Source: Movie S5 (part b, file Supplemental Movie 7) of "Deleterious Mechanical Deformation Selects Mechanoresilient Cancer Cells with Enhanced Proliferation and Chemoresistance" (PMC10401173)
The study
The authors push suspended cancer cells by flow through microfluidic constrictions about as narrow as capillaries, and ask which cell and nuclear properties go with survival or death after squeezing.

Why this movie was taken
To watch proteins of the nuclear lamina during deformation of a live cell. An MCF7 human breast cancer cell was transfected with mCerulean-lamin B1 and mCherry-lamin A/C. This single panel shows one red signal, probably mCherry-lamin A; that it is not the lamin B1 channel is inferred from the colour. The dashed lines appear to outline the channel: a 5 µm constriction, with an opening 2 µm wide. No drug treatment is mentioned. Frame interval and scale bar are not given.

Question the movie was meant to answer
How do the shape of the labelled lamina and the distribution and brightness of its signal behave while the nucleus passes through the channel?

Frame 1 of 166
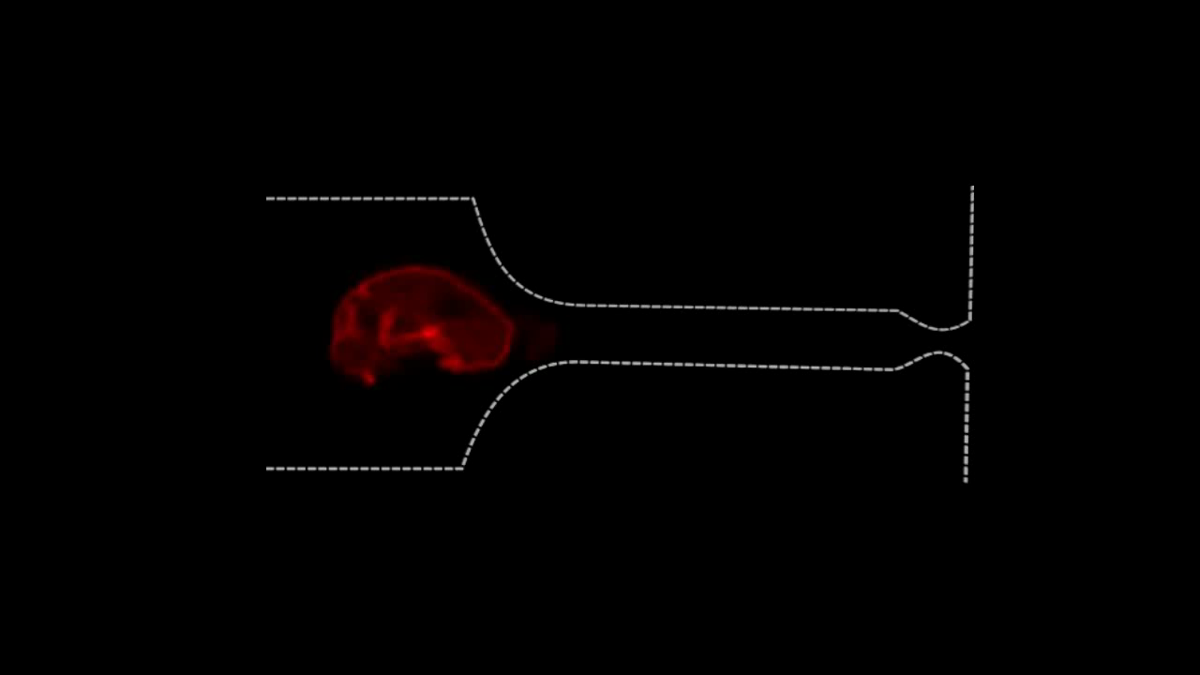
The nucleus of this MCF7 cell is about to be forced into a channel narrower than itself, testing how its lamina carries the load. Lamins A/C and B1 form separate but interacting filament networks beneath the inner nuclear membrane, anchoring chromatin and coupling to the cytoskeleton. In isolated nuclei, chromatin resists small stretches and lamin A/C stiffens the nucleus beyond about 30% strain (PMC5973264); lamina defects favour envelope rupture. The signal, probably mCherry-lamin A, shows mainly the lamina; the plasma membrane and most of the cytoplasm, which transmit the flow's push, are unseen, apart from a faint patch just ahead of the nucleus.

The nucleus still sits at the funnel mouth, roughly twice as wide as the straight channel ahead. Lamin traces a thin rim over its convex side and leading end, with a diffuse interior. A lamin B1 recording of what appears to be the same nucleus shows the rim and folds but almost no interior signal, which fits lamin A here: it has a nucleoplasmic pool, whereas farnesylated B1 stays at the membrane. The nucleus is already kidney-shaped: its concave side is indented, and bright bands run inward from there. Because both lamins mark these bands, they are probably envelope folds, where doubled lamina brightens the signal, rather than aggregates of one overexpressed lamin. Such folds would provide slack envelope to unfold before the lamina must stretch. The leading end tapers toward the entrance, perhaps early deformation, but one frame cannot separate that from pre-existing lobulation.

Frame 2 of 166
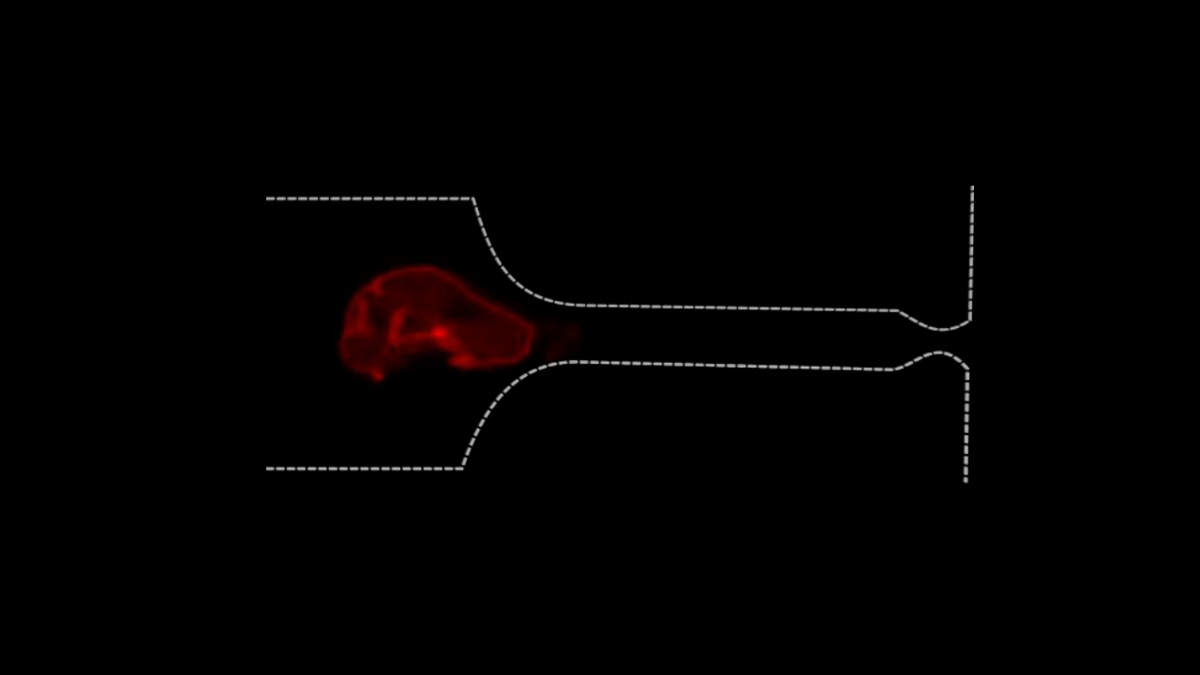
The nucleus is starting to yield to the funnel, and only its front half deforms. Its leading end advances about twice as far as its rear, so the nucleus lengthens by roughly 6%. Nearly all of that gain lies ahead of the bright central fold, while the spacing of the folds and rear edge barely changes. This supports early deformation as at least part of the taper seen at the start.

The flank facing the funnel wall flattens from convex to slightly hollow, though the lamin rim does not reach the wall. Unlabelled cytoplasm probably fills that gap and transmits the wall's push as flow drives the cell in. The rim stays continuous without a clear brightness change, and the bright folds remain, so this small strain is probably met by reshaping rather than by unfolding them.

The very faint patch ahead of the nucleus moves forward with it, so it belongs to this cell. Cytoplasmic tagged lamin A is likelier than out-of-focus nucleus, whose lamina should also carry lamin B1: the lamin B1 recording shows no clear counterpart.

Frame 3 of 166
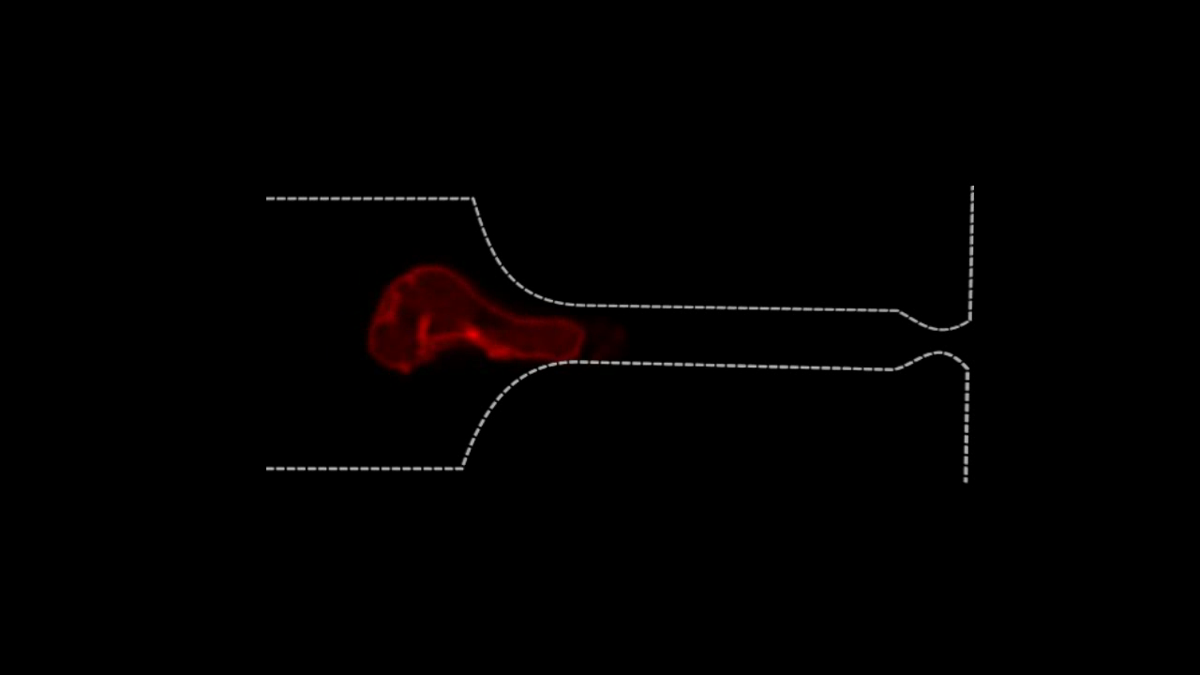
The front of the nucleus has entered the straight channel, and strain is spreading backward to the folds. The leading tip again advances almost twice as far as the rear, so the nucleus lengthens by about 10%. The part ahead of the bright central fold stretches most, roughly 20%, and narrows into a blunt finger by about a quarter. Its lower side lies nearly at the wall while a gap remains above, probably holding unlabelled cytoplasm.

Unlike before, the two main folds are now moving apart. The rear lobe barely deforms and stays about twice the channel's width, making it the main obstacle to entry. Nuclear contents may be flowing forward into the finger, but lamin alone cannot show this.

The rim stays continuous without clear bleb or dilution, and the folds remain bright. Fold separation may mean some slack is being drawn on, though the folds have not opened. The faint patch still travels just ahead of the tip, which fits cytoplasm moving with the cell.

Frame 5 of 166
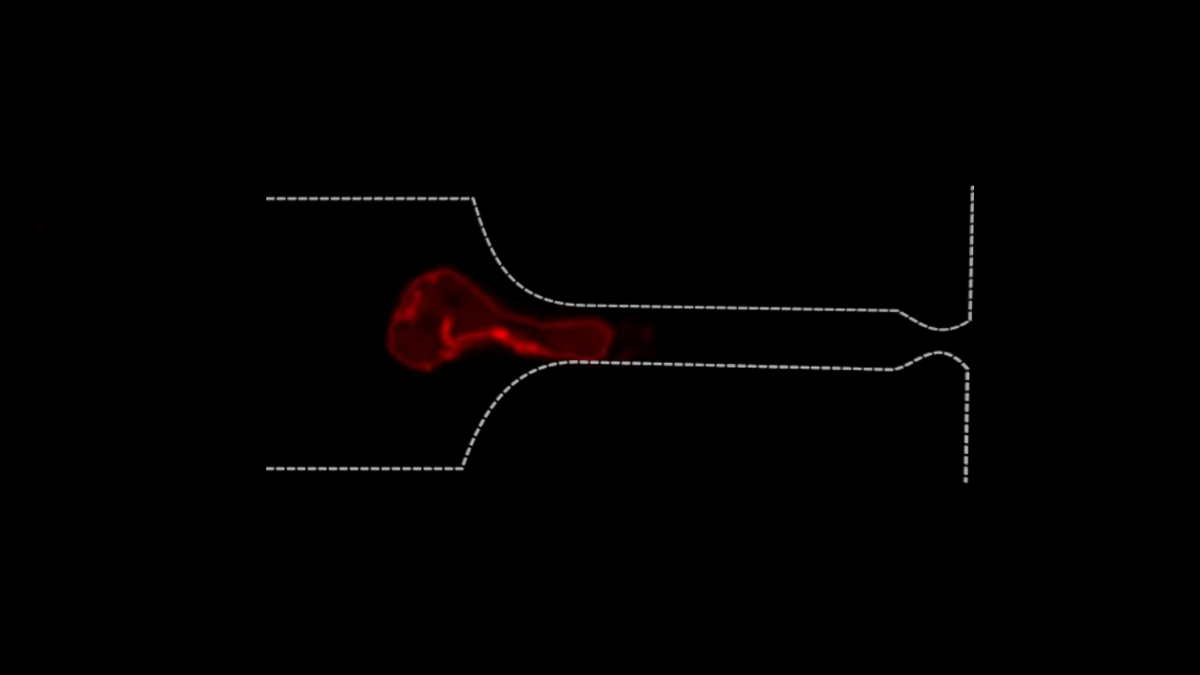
Strain has moved from the front of the nucleus into its rear half. The finger ahead of the central fold now advances at nearly constant length, while the part behind it stretches by about 7%. The whole nucleus lengthens by only about 4%, and the rear lobe begins to narrow slightly. The finger, already fitted to the channel, probably passes axial tension back to the wider lobe held at the funnel.

Just behind the blunt tip, the nucleus thins into a waist narrower than both the tip and the channel. Because the upper rim there does not touch the wall, direct wall contact cannot explain it alone; axial stretching, pressure from surrounding cytoplasm, or an existing indentation deepening could contribute.

The folds lean and curve toward the nucleus's long axis but stay bright, so they are being reoriented, not clearly unfolded. The lamin rim remains continuous. The faint patch keeps its distance from the tip, suggesting it travels with the cell.

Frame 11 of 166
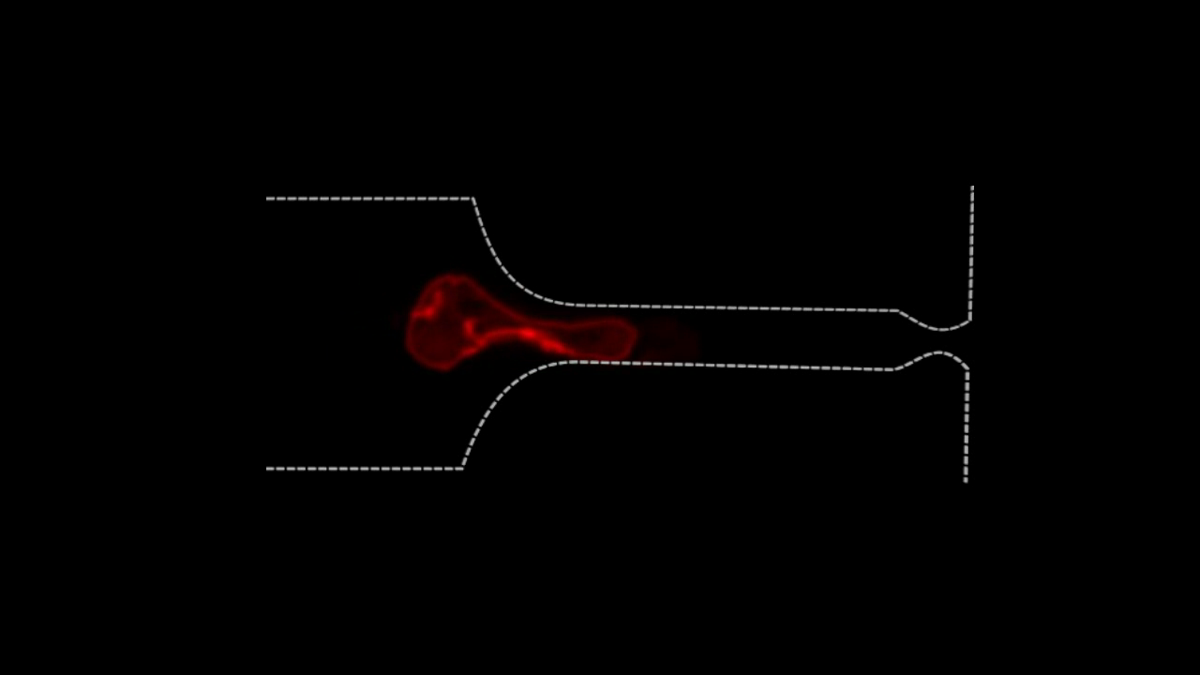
The nucleus drops into slow creep with its rear lobe held in the funnel. After one quick initial step, its tip and rear edge forward together at about a tenth of the earlier pace, and length grows by only 2 to 3%. Fast deformation followed by creep fits a viscoelastic nucleus, but falling driving pressure or friction of the unseen cytoplasm against the walls could also slow it.

The finger keeps its length, so the small gain lies behind it, mainly in the folded neck. The rear lobe narrows by about 5% and remains too wide for the channel. The lamin rim stays continuous and the folds bright, giving no clear sign of unfolding or dilution.

The faint patch now spreads ahead of the tip, its front advancing about twice as far, so it no longer keeps a fixed spacing. Cytoplasm containing tagged lamin A is probably flowing forward past the slowed nucleus into the cell's front. Leakage of nuclear lamin is possible, but the patch was present from the start and no break or bleb is visible.

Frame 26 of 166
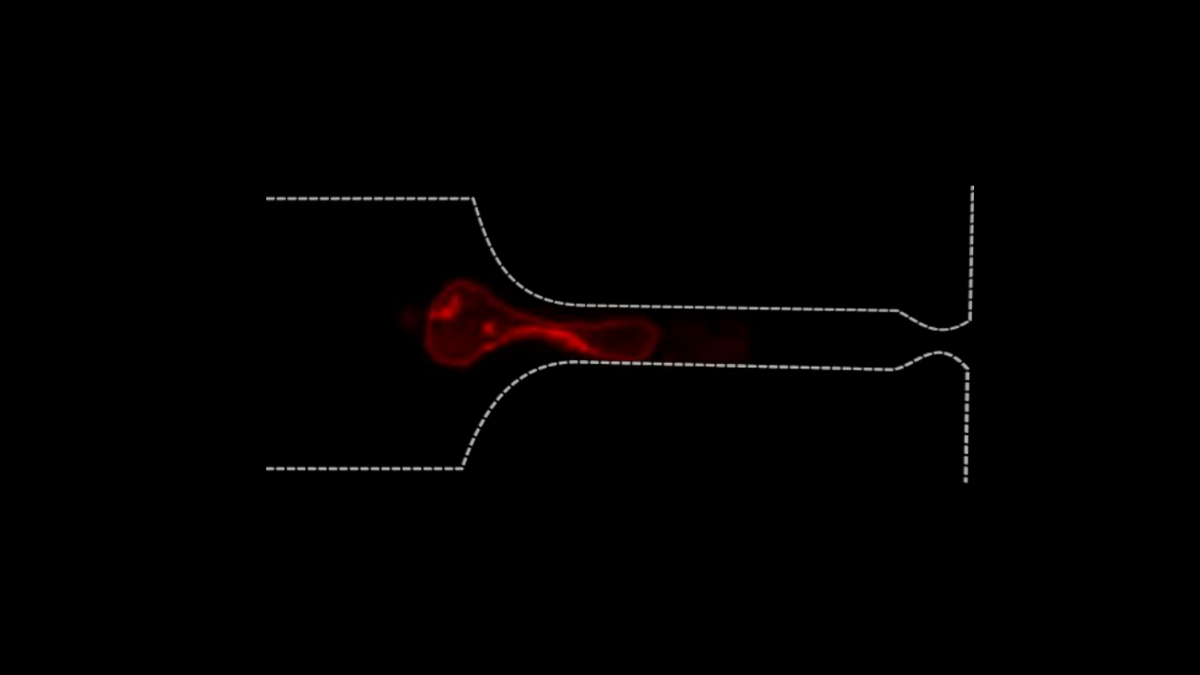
The nucleus keeps creeping inward as a nearly rigid length while its rear lobe is slowly squeezed. Tip and rear advance almost equally, so length changes by only about 1%, yet the lobe narrows by roughly 8%. Its contents may be moving into the neck or deforming out of plane; one optical view cannot exclude volume loss. The creep is steady, as expected if the slowly yielding lobe limits entry.

The folds are now rearranging. The hooked inner fold shrinks to a spot, and the bright neck band becomes longer and smoother, with a less distinct peak. This could be partial unfolding or alignment under tension, though rotation out of focus would look similar. The rim stays continuous.

The faint patch's front again advances over twice as far as the nucleus, supporting cytoplasmic flow past it. A faint spot now trails behind the rear edge, possibly lagging cytoplasm containing tagged lamin; a small nuclear fragment or bleb is not excluded.

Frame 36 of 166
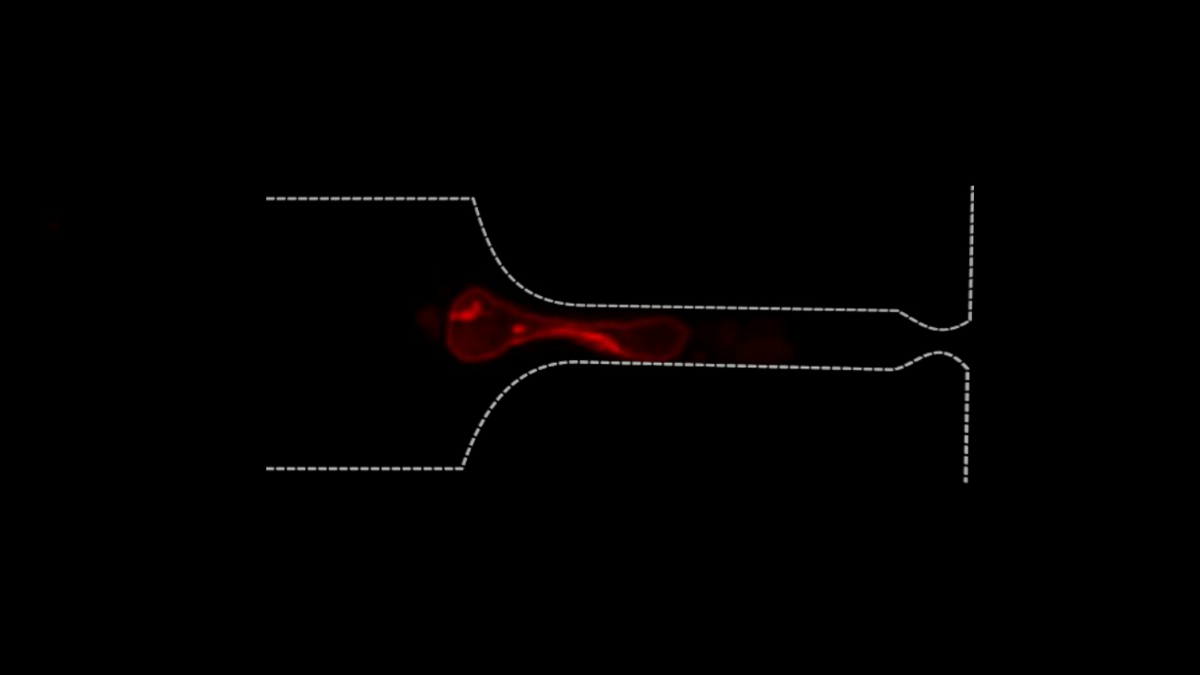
The rear lobe is now yielding faster than before, still by slow creep rather than a sudden give. The nucleus advances steadily, its tip moving about 40% further than its rear, so it lengthens by about 3% while the lobe narrows by roughly 15%. The inner lamin spot keeps its distance from the tip but moves away from the rear edge, placing most of the stretch in the lobe. Lobe contents are probably being drawn toward the neck, though flattening out of plane is possible.

The spot lengthens along the axis, and the upper rim closes toward the bright neck band, consistent with lamina aligning under tension. The lobe's hooked fold and the neck band remain bright, so slack is not clearly used up. The rim shows no visible gap or clear dilution.

The leading faint patch still outruns the tip, but by less, about 1.4-fold. The trailing patch broadens and follows the rear with only slight lag, favouring material carried with the cell, probably cytoplasm; a bleb remains possible.

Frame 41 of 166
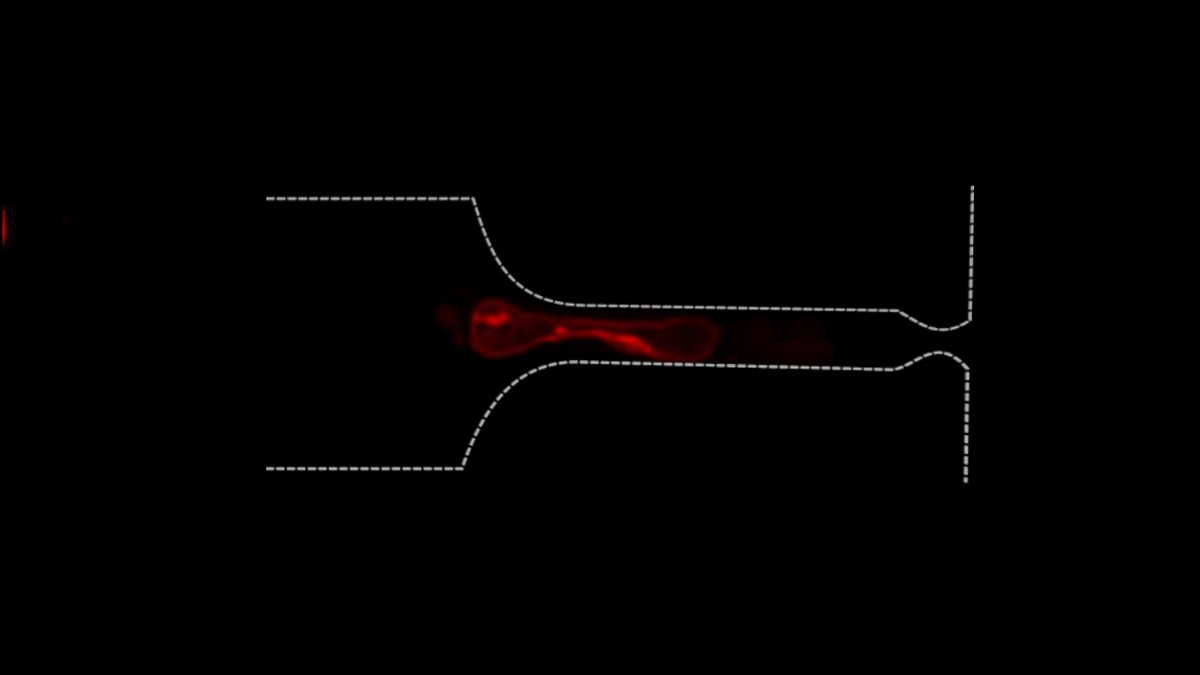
The rear lobe is giving way at the funnel, narrowing by about a fifth in half the time its previous 15% took. It now roughly matches the channel's width, so it is becoming less of an obstacle, yet the nucleus lengthens by only about 2%. Advance peaks early and then slackens.

The inner lamin spot moves further than either end, about 1.4 times as far as the tip. The lobe side therefore lengthens by more than a fifth while the front part shortens slightly. Contents are probably being squeezed from lobe to neck, although the spot may be a sliding fold, not a fixed marker. The wall does not touch the lobe's rim, so unseen cytoplasm probably transmits the squeeze.

The lobe's hooked fold compacts and lies closer to the axis, still bright, so it looks gathered rather than unfolded. The rim shows no gap. The leading patch outruns the tip by only about a quarter, suggesting that cytoplasmic flow past the nucleus is easing.

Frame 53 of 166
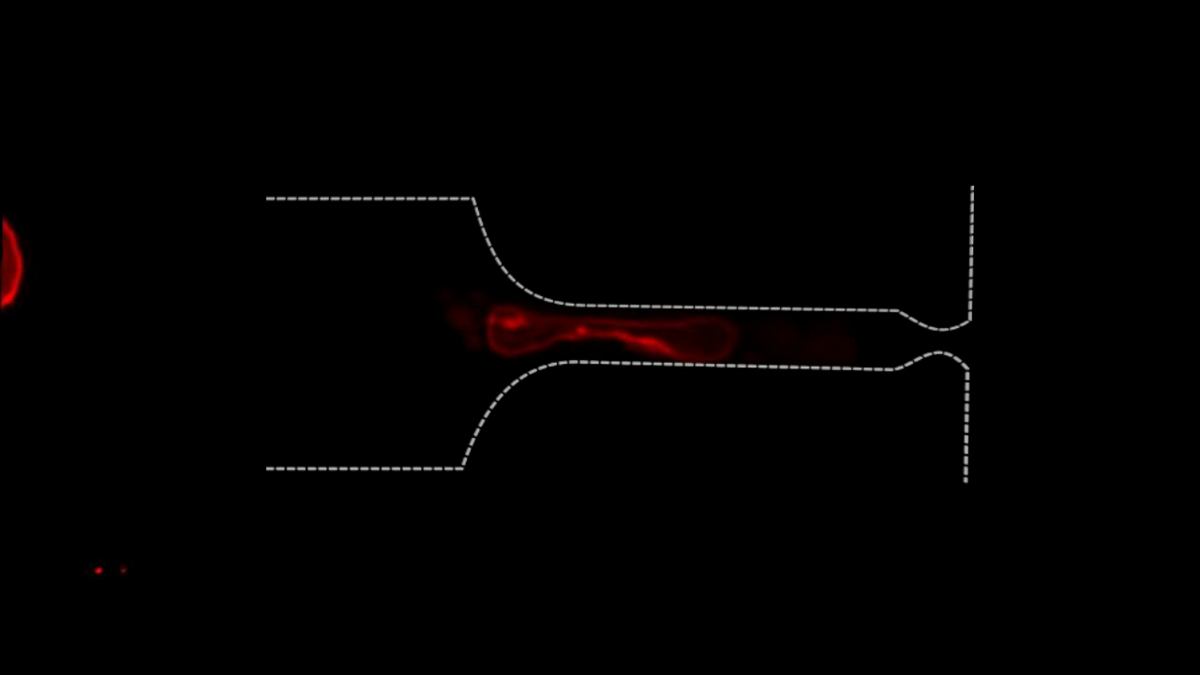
The nucleus slows again at the funnel even though its rear lobe now nearly fits. Its average pace falls to about a quarter of that during the lobe's last yielding, with a near standstill of several frames before it moves on in small steps. Lobe width alone therefore no longer explains the resistance; cytoplasm packed around the lobe, wall friction or lower driving flow could each hold it. The nucleus lengthens by only about 1 to 2%, while the lobe narrows by roughly a tenth to slightly less than the channel width. The lobe thins before reaching the straight walls and without touching the funnel, so surrounding cytoplasm and axial pull through the neck probably do the squeezing. The inner spot outruns the rear edge slightly, so the small stretch remains in the lobe.

The lobe's hooked fold dims but persists, and the rim shows no gap. The signal also looks weaker along the rest of the nucleus, too broadly for so small an elongation to explain by lamina dilution; bleaching is likelier, because the lamin B1 signal of the same nucleus barely changes.

The trailing faint material spreads into small patches, probably lagging cytoplasm: they too lack lamin B1, although fragments remain possible. Upstream, a second nucleus edges into view, its visible edge smoothly rounded with a brighter, continuous lamin rim. It gives an unconfined shape comparison, but its brightness may reflect higher expression or less bleaching.

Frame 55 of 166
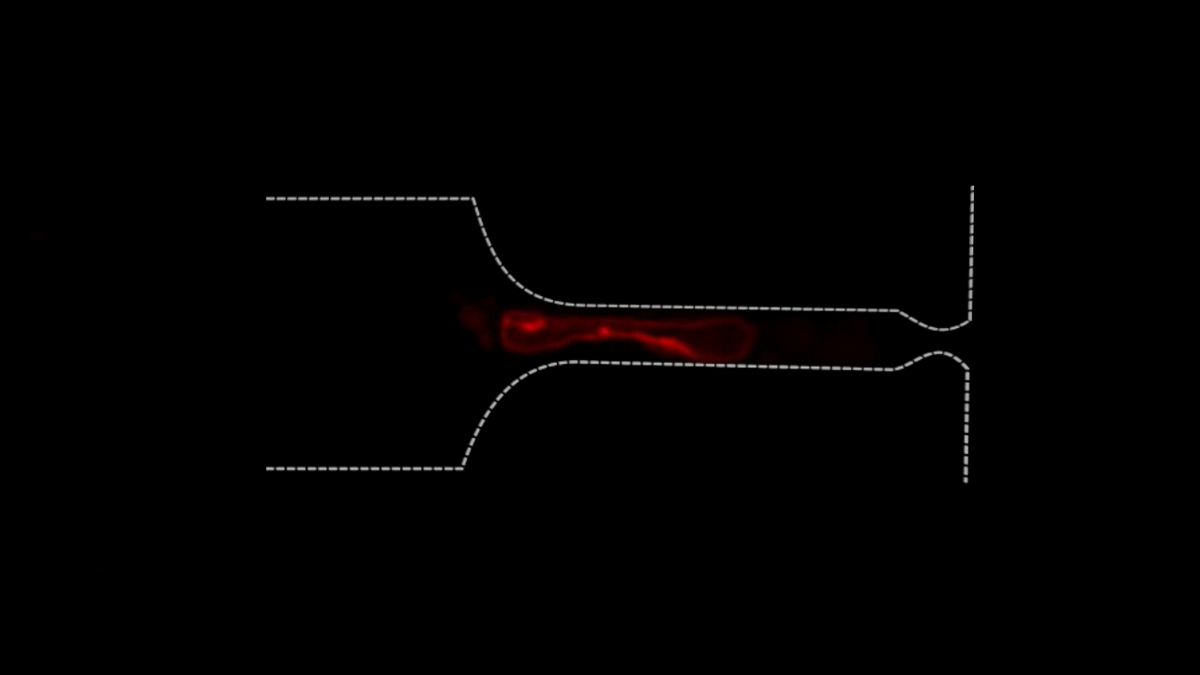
The nucleus gives way in a surge: after one slow step, the next carries it forward about four times as far. Most deformation is again in the rear lobe, which narrows by about a sixth to roughly three-quarters of the channel width while still in the funnel. Total length grows by only 1 to 2%. The inner lamin spot moves further than either end, so the lobe side lengthens by about a tenth while the front shortens slightly; nuclear contents may be shifting forward, or the fold itself sliding.

The lobe's hooked fold flattens along the axis but stays bright, so some envelope slack probably remains. The rim shows no gap, and the signal does not dim further.

Faint material ahead and behind now keeps pace with the nucleus, suggesting that nucleus and cytoplasm move together. The second nucleus, which had been edging in slowly, is gone within a step just before the surge, so it was probably only passing by in the flow; a linked rise in flow or pressure might have helped the surge, but that is a guess.

